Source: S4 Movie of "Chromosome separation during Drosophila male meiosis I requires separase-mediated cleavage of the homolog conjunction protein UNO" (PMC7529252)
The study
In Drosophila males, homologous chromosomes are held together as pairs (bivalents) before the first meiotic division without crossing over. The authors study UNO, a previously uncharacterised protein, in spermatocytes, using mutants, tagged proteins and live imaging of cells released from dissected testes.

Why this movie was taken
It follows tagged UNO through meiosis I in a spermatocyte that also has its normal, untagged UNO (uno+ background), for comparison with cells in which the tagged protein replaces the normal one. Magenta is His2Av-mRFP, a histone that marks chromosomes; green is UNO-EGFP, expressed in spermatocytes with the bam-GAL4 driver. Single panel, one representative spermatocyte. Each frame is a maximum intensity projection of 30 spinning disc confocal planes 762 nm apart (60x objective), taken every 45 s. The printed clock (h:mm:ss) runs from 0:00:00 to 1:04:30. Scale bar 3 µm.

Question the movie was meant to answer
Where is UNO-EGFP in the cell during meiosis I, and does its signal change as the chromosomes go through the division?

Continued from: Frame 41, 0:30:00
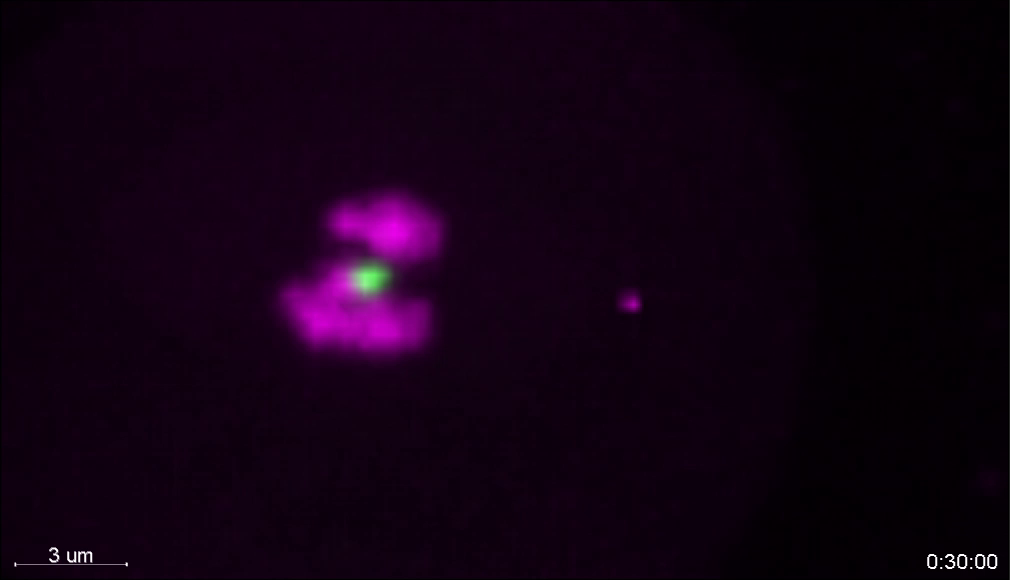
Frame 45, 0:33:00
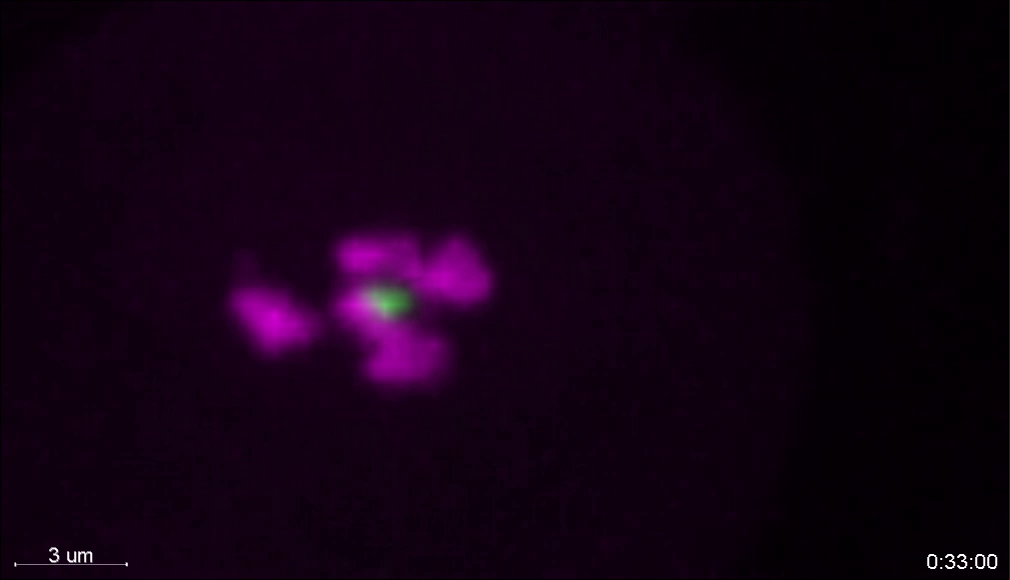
The spermatocyte has entered anaphase I: its autosomal homologs are parting, so the linkage that held them has given way. One bivalent loosens slightly by 0:31:30, then by 0:33:00 its halves lie about 3.3 µm apart. The other bivalent has split into two lobes roughly 2.3 µm apart and still touching. Both separate along the shared axis inferred earlier, supporting those bi-orientation readings. Since 0:32:15 repeats 0:31:30, onset could fall anywhere between 0:31:30 and 0:33:00.

UNO-EGFP, nearly steady throughout alignment, now drops: the focus loses about a fifth of its total signal and about 30% of its peak, and becomes slightly elongated. The peak was close to saturation, so the true fall may be larger. Total His2Av-mRFP on the chromosomes is unchanged, so bleaching does not explain it. UNO is probably being removed as APC/C activation frees separase: later work shows that UNO carries a separase cleavage site and that cutting it is enough to release homologs (PMC9767379), though this movie does not report separase. X and Y are not visibly apart yet, and most of the UNO still sits on sex chromatin between the autosomes. The autosomes therefore part while the sex-chromosome store is still largely present, perhaps because their far smaller store is exhausted first.

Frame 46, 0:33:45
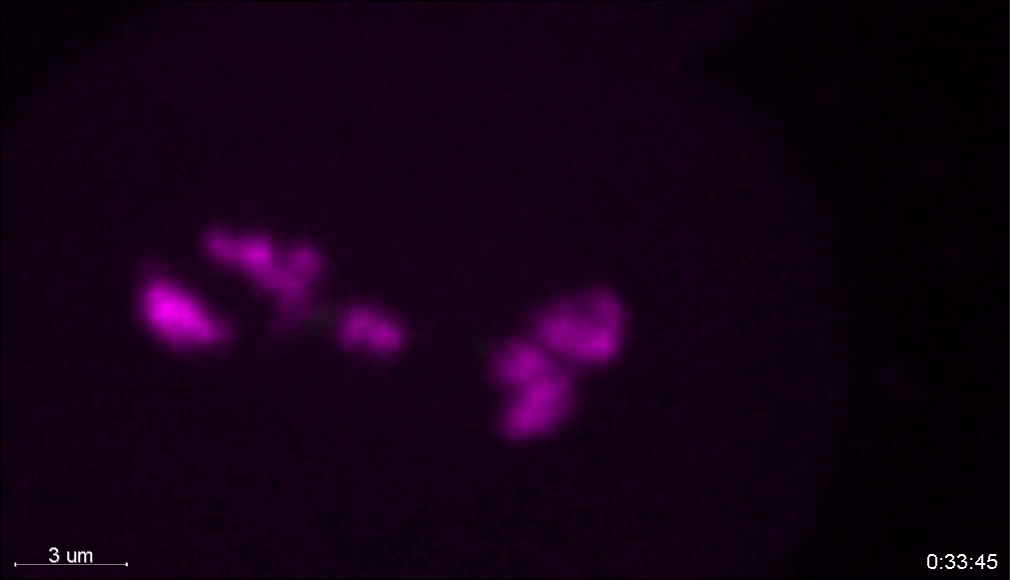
The spermatocyte is now in full anaphase I and has almost emptied the sex-chromosome junction of UNO. Both autosomal pairs have separated cleanly, with homologs about 9-10 µm apart along the shared axis, up from roughly 2-3 µm. Kinetochore movement toward the poles and spindle elongation could both contribute.

UNO-EGFP falls to about 5% of its former peak while His2Av-mRFP stays bright, arguing against bleaching or focus loss. Most of its removal therefore falls within these 45 s. The remnant is also divided: a brighter streak lies between chromatin trailing from one autosomal set and a separate mass lagging about 4 µm behind the other, while a fainter spot lies about 4 µm away, ahead of that mass and next to the other set. The trailing chromatin and lagging mass are probably X and Y, now separating after the autosomes, so the linker may be pulled apart between them as it dissolves. This strengthens the case that UNO marked a bi-oriented X-Y junction, though the lagging mass could include a fourth chromosome. A slight lag of the sex chromosomes is also reported in cells overexpressing MNM (PMC6538143).

UNO is lost as the X-Y linkage gives way, as expected if its removal frees the pair. Separase cleavage is the likely cause from other work, but the movie itself does not exclude other proteolysis or release with dilution.

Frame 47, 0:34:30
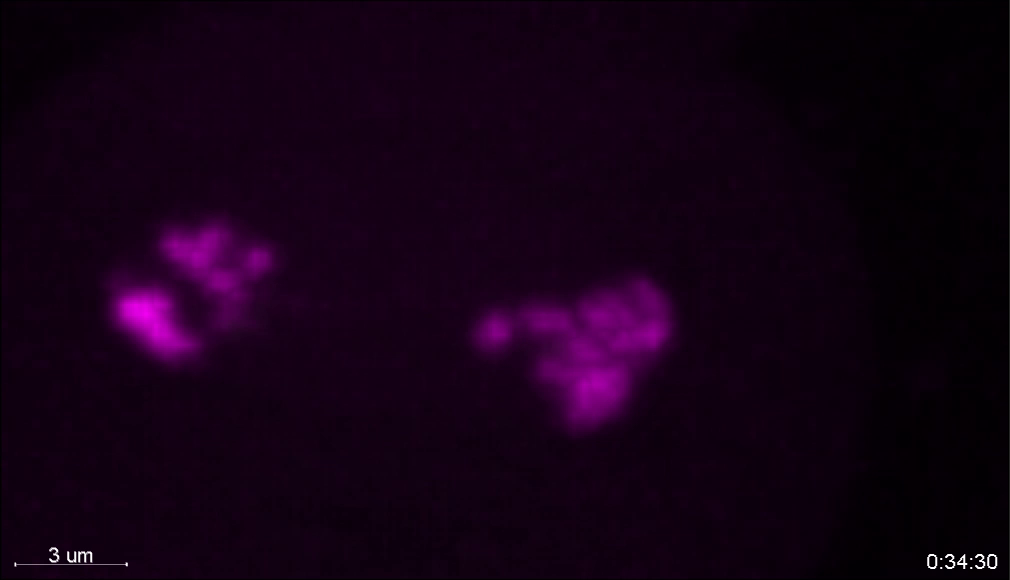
The spermatocyte completes the separation of its sex chromosomes, so all linkage between homologs now appears to have given way. The lagging mass, probably X or Y, travels about 3-4.5 µm to join its autosomal set, trailing as a thin arm with a small bead at its end. The chromatin trailing from the other set draws in, leaving over 5 µm between the sets with no visible bridge. The bead could be a stretched chromosome arm or a fourth chromosome.

The autosomal sets reach about 11 µm apart, moving much less than in the previous 45 s, so the fastest poleward phase has passed. Their dyads also look more lobed, perhaps because sister arms are loosening as arm cohesin is lost; centromeric cohesin is known to persist to meiosis II.

UNO is no longer visible at normal brightness. When strongly brightened, two remnants of about 2% of the former focus remain, one at the inner side of each set and now nearly 9 µm apart. A little UNO therefore seems to be carried off on both sides, probably with X and Y, but far too little for sharing between them to explain the loss, so destruction or dispersal removed nearly all of it.

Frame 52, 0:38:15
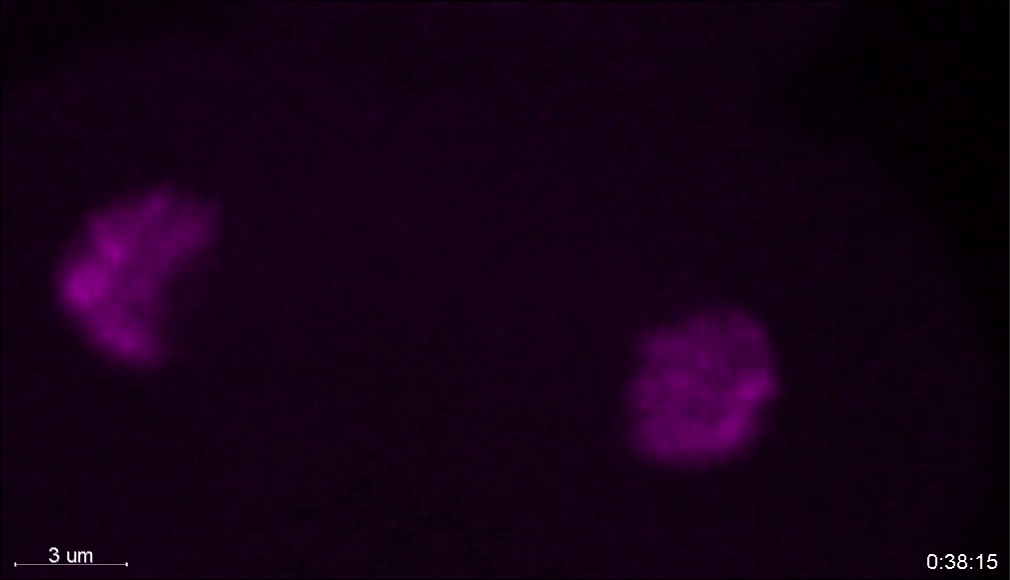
The spermatocyte passes from late anaphase into telophase I: each homolog set gathers into one mass and its chromatin starts to loosen. By 0:35:15 the trailing arm and bead are drawn into their set, so nothing lags. The sets move from about 11 to 15.5 µm apart, at roughly 1 µm per 45 s, far slower than the first anaphase burst. Spindle elongation (anaphase B) probably drives this, since the cell edge beyond one set also moves outward by about 3 µm.

At 0:36:00 one set still shows separate arms lying roughly along the separation axis, as expected if centromeres lead poleward and arms trail. By 0:38:15 these blur into a rounder, fainter mass about 4 µm across, and the other set fuses into a crescent. Decondensation as Cdk1 activity falls fits this, though bleaching may add to the dimming.

At most a trace of UNO-EGFP lingers at the inner side of one set at 0:35:15; from 0:36:00 it is undetectable at both poles and between them, so there is no sign that UNO reloads once the homologs have parted.

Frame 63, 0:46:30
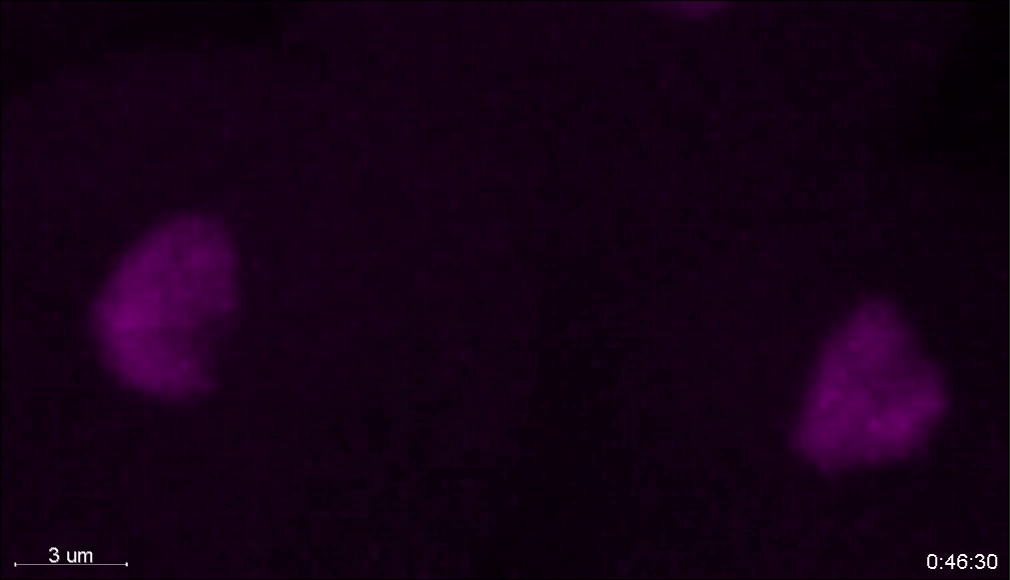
The spermatocyte finishes driving its homolog sets apart and settles into telophase I. The sets separate from about 15.5 to 18.5 µm by 0:41:15, then level off near 19 µm, so spindle elongation probably ends around this time.

Chromatin at both poles becomes smoother and dimmer: one set's crescent partly fills in, while the other goes from round to wedge-shaped as its separate arms blur. Yet each mass stays about 4-5 µm long, so loosening is modest and bleaching probably explains part of the dimming. No sharp nuclear boundary is visible, although envelope reassembly would be expected about now. From about 0:44:15 cytoplasmic histone becomes fainter midway between the sets, perhaps from furrowing or exclusion by the central spindle, but no furrow edge is clear enough to claim cytokinesis.

UNO-EGFP remains undetectable in both sets, more than 10 minutes after its last trace faded. UNO therefore shows no reloading as chromatin loosens, consistent with a role limited to keeping homologs paired before anaphase I.

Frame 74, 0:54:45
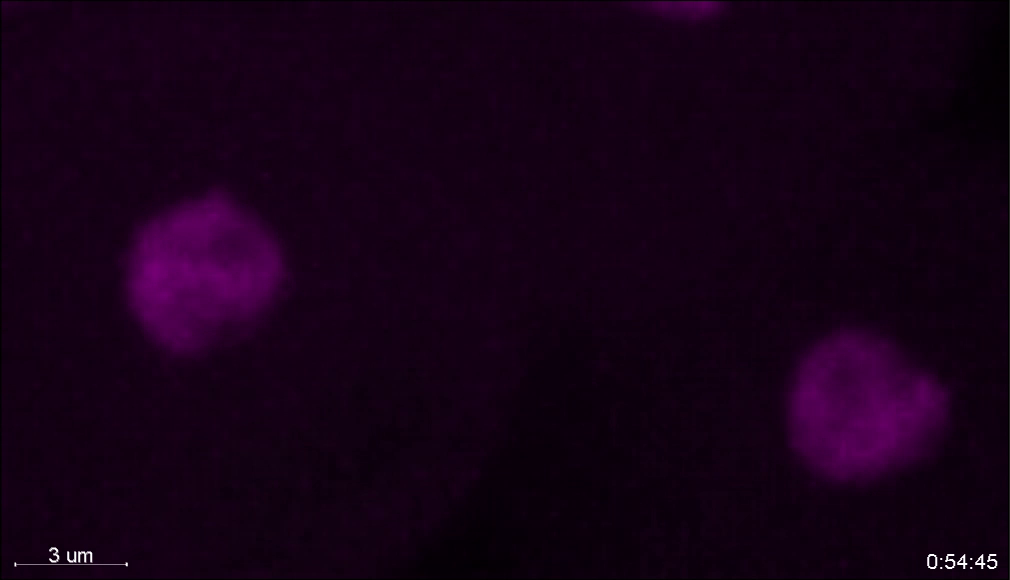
The spermatocyte is probably rebuilding two daughter nuclei and entering the short interkinesis before meiosis II. One homolog set changes from a crescent to a nearly round body about 4 µm across: by 0:51:00 dimmer chromatin fills its hollow side, and the difference mostly evens out by 0:53:15. The other loses its wedge shape by 0:51:00, keeping only a small poleward bulge. Rounding with a mottled interior fits chromatin decondensing inside a reassembling envelope, though no envelope is labelled. The nuclei also drift from about 19 to 18 µm apart, so spindle elongation is over.

Cytokinesis now has better support than at 0:46:30. The histone-poor zone between the sets becomes a wedge with a curved edge, clearer from 0:49:30, probably the cortex of one daughter at an ingressing furrow. The opposite side of the furrow is not evident, so closure cannot be judged.

UNO-EGFP stays undetectable in both nuclei, so nuclear rebuilding does not visibly bring it back.

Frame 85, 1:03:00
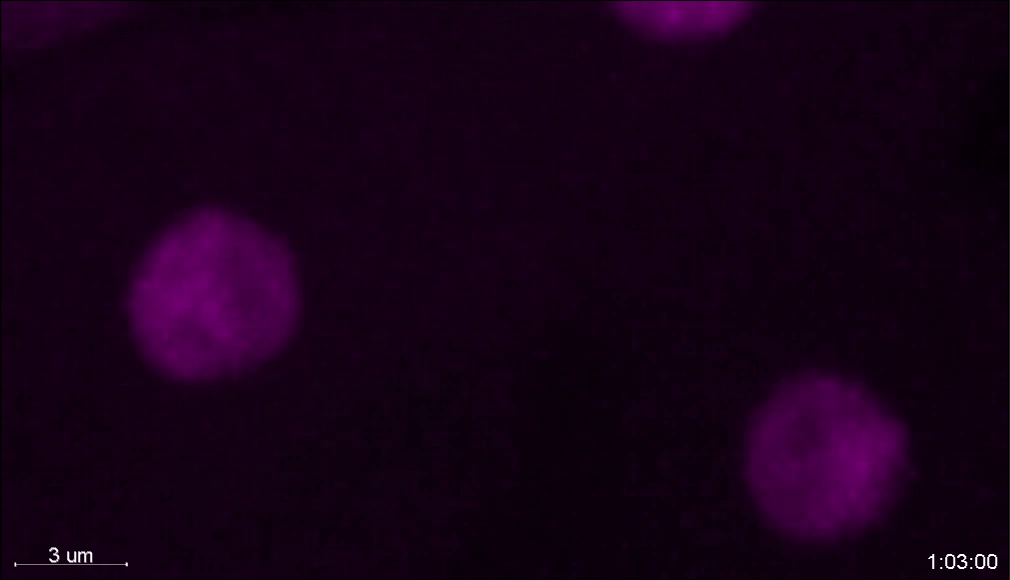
The two daughter nuclei finish rounding up and enlarge slightly, as expected in the brief interkinesis before meiosis II. The nucleus that kept a poleward bulge absorbs it gradually, leaving only a slight corner, while it grows from about 3.9 to 4.1 µm across and its sister from 3.9 to 4.4 µm. Chromatin decondensing inside an importing envelope would explain this, though flattening of the cells could contribute. Inside the once-bulged nucleus, a histone-poor patch about 1 µm wide is clear by 0:57:45 and persists, with denser chromatin still on the poleward side; it could be a re-forming nucleolus or simply a gap between chromosomes.

The nuclei come closer, from 18 to about 17 µm, mostly before 0:57:45. The histone-poor cleft between the daughters narrows but stays dark, probably as their facing surfaces press together after furrowing, so there is no sign that the furrow regresses. Complete separation is not expected: male germ cells of Drosophila skip abscission and stay joined by ring canals 1-2 µm wide (PMC8870657).

UNO-EGFP stays undetectable in both nuclei, about 27 minutes after its last trace faded, so UNO does not visibly return before meiosis II, when there are no homolog pairs to hold.

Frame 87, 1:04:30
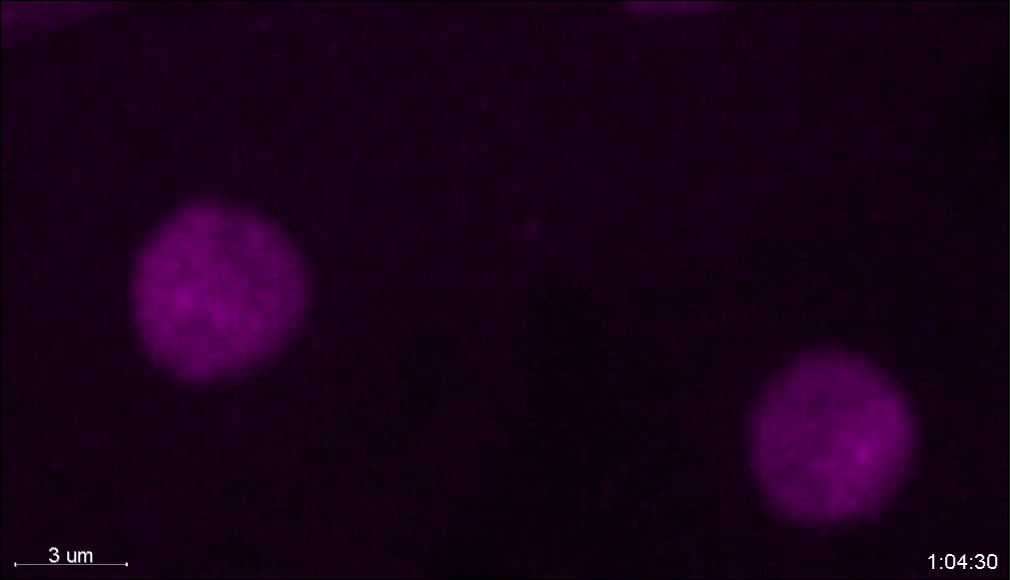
The two daughter nuclei are settled in interkinesis, with their chromatin probably continuing to loosen. The last corner of the poleward bulge is gone by 1:04:30, and both nuclei become smoother and slightly larger, by 0.1-0.2 µm. The histone-poor patch is fainter in this last view but can still be made out, so a re-forming nucleolus and a gap between chromosomes both remain possible. A small dense spot on the poleward side could be heterochromatin that stays compact. The nuclei hold about 17 µm apart, and neither begins condensing for meiosis II.

UNO-EGFP remains undetectable, more than 28 minutes after its last trace. Across the movie, it forms one bright focus on the putative X-Y bivalent, with only very faint specks on the autosomes, and survives condensation, loss of the nuclear barrier and metaphase. It begins to fall between 0:31:30 and 0:33:00, loses nearly everything in the next 45 s, is gone by 0:36:00 and does not return. This timing fits a homolog linker removed at anaphase onset, and other work makes separase the likely cause. This one cell, which also has normal UNO, cannot show that UNO is required or that its removal causes separation.

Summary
The spermatocyte keeps each homolog pair joined until anaphase I so that opposing spindle pulls can bi-orient it, then releases the linkage. At 0:00:00, three chromatin territories occupy the prophase nucleus, and UNO forms one bright focus at the smallest, probably X-Y. The territories condense and the nuclear barrier opens, fastest just before 0:02:15 and mostly by 0:03:45. From about 0:06:00, bivalents turn and travel unevenly, as expected while kinetochores gain and lose microtubules. They form a metaphase-like group by 0:15:45 and stay together until at least 0:31:30, one autosomal bivalent stretching briefly without splitting. Between 0:31:30 and 0:33:00 the autosomal homologs begin parting and UNO dims. The homolog sets are 9-10 µm apart at 0:33:45, and the lagging sex chromatin has separated by 0:34:30. The sets then move apart more slowly, reaching about 19 µm, probably by spindle elongation. Two rounded daughter nuclei form, apparently in interkinesis at 1:04:30. A cleft persists between the daughters, so furrowing is likely; ring canals are known to keep such cells joined (PMC8870657).

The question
UNO-EGFP sits in one compact focus on the putative X-Y bivalent (0:00:00, 0:09:45, 0:24:00). Specks about 2% as bright, visible only when strongly brightened, lie on the large autosomes. The focus survives condensation, opening of the nuclear barrier and alignment, loses about a fifth of its signal and 30% of its peak by 0:33:00, and is near 5% at 0:33:45, split into two remnants. Remnants of about 2% go toward opposite sets at 0:34:30, and nothing is detectable from 0:36:00 to the end. Histone signal remains, so bleaching is an unlikely cause. The movie answers location and timing clearly for this cell. It only partly identifies the site, because X, Y and rDNA are unlabelled. It does not itself show the cause; in a separase-depleted spermatocyte filmed for the same study the focus persists, and later work shows that cutting UNO is enough to release homologs (PMC9767379). With normal UNO present, it cannot show that the tagged protein works or that its loss causes separation.

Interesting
1. Autosomal homologs part while most of the sex-chromosome UNO is still there. The autosomes carry only faint specks, so a far smaller linker store may be cleared first under the same trigger. I am fairly confident that the specks are real, less so that they are the linker. Test with more sensitive, faster imaging of endogenously tagged UNO and acute UNO depletion.

2. The presumed sex chromosomes finish separating after the autosomes, between 0:33:45 and 0:34:30, as UNO splits into two vanishing remnants. A larger linker store may take longer to clear: cells overexpressing MNM show a stretched focus and a slight X-Y lag (PMC6538143). Late bi-orientation or tangled rDNA could also delay them. The lag is fairly clear; its cause is a guess. Test with X- and Y-specific labels, faster imaging and altered UNO dosage.

3. UNO shifts across the aligned group by 0:18:00 and returns to its middle by about 0:24:45, while the autosomes stay close together. The X-Y pair may bi-orient later than the autosomes. It need not have delayed anaphase, since the roughly 16-minute alignment is within the 15-20 minutes reported for wild type (PMC6538143). I hold this with low confidence, since projection hides depth. Test with labelled kinetochores and microtubules plus checkpoint inhibition, in many cells.

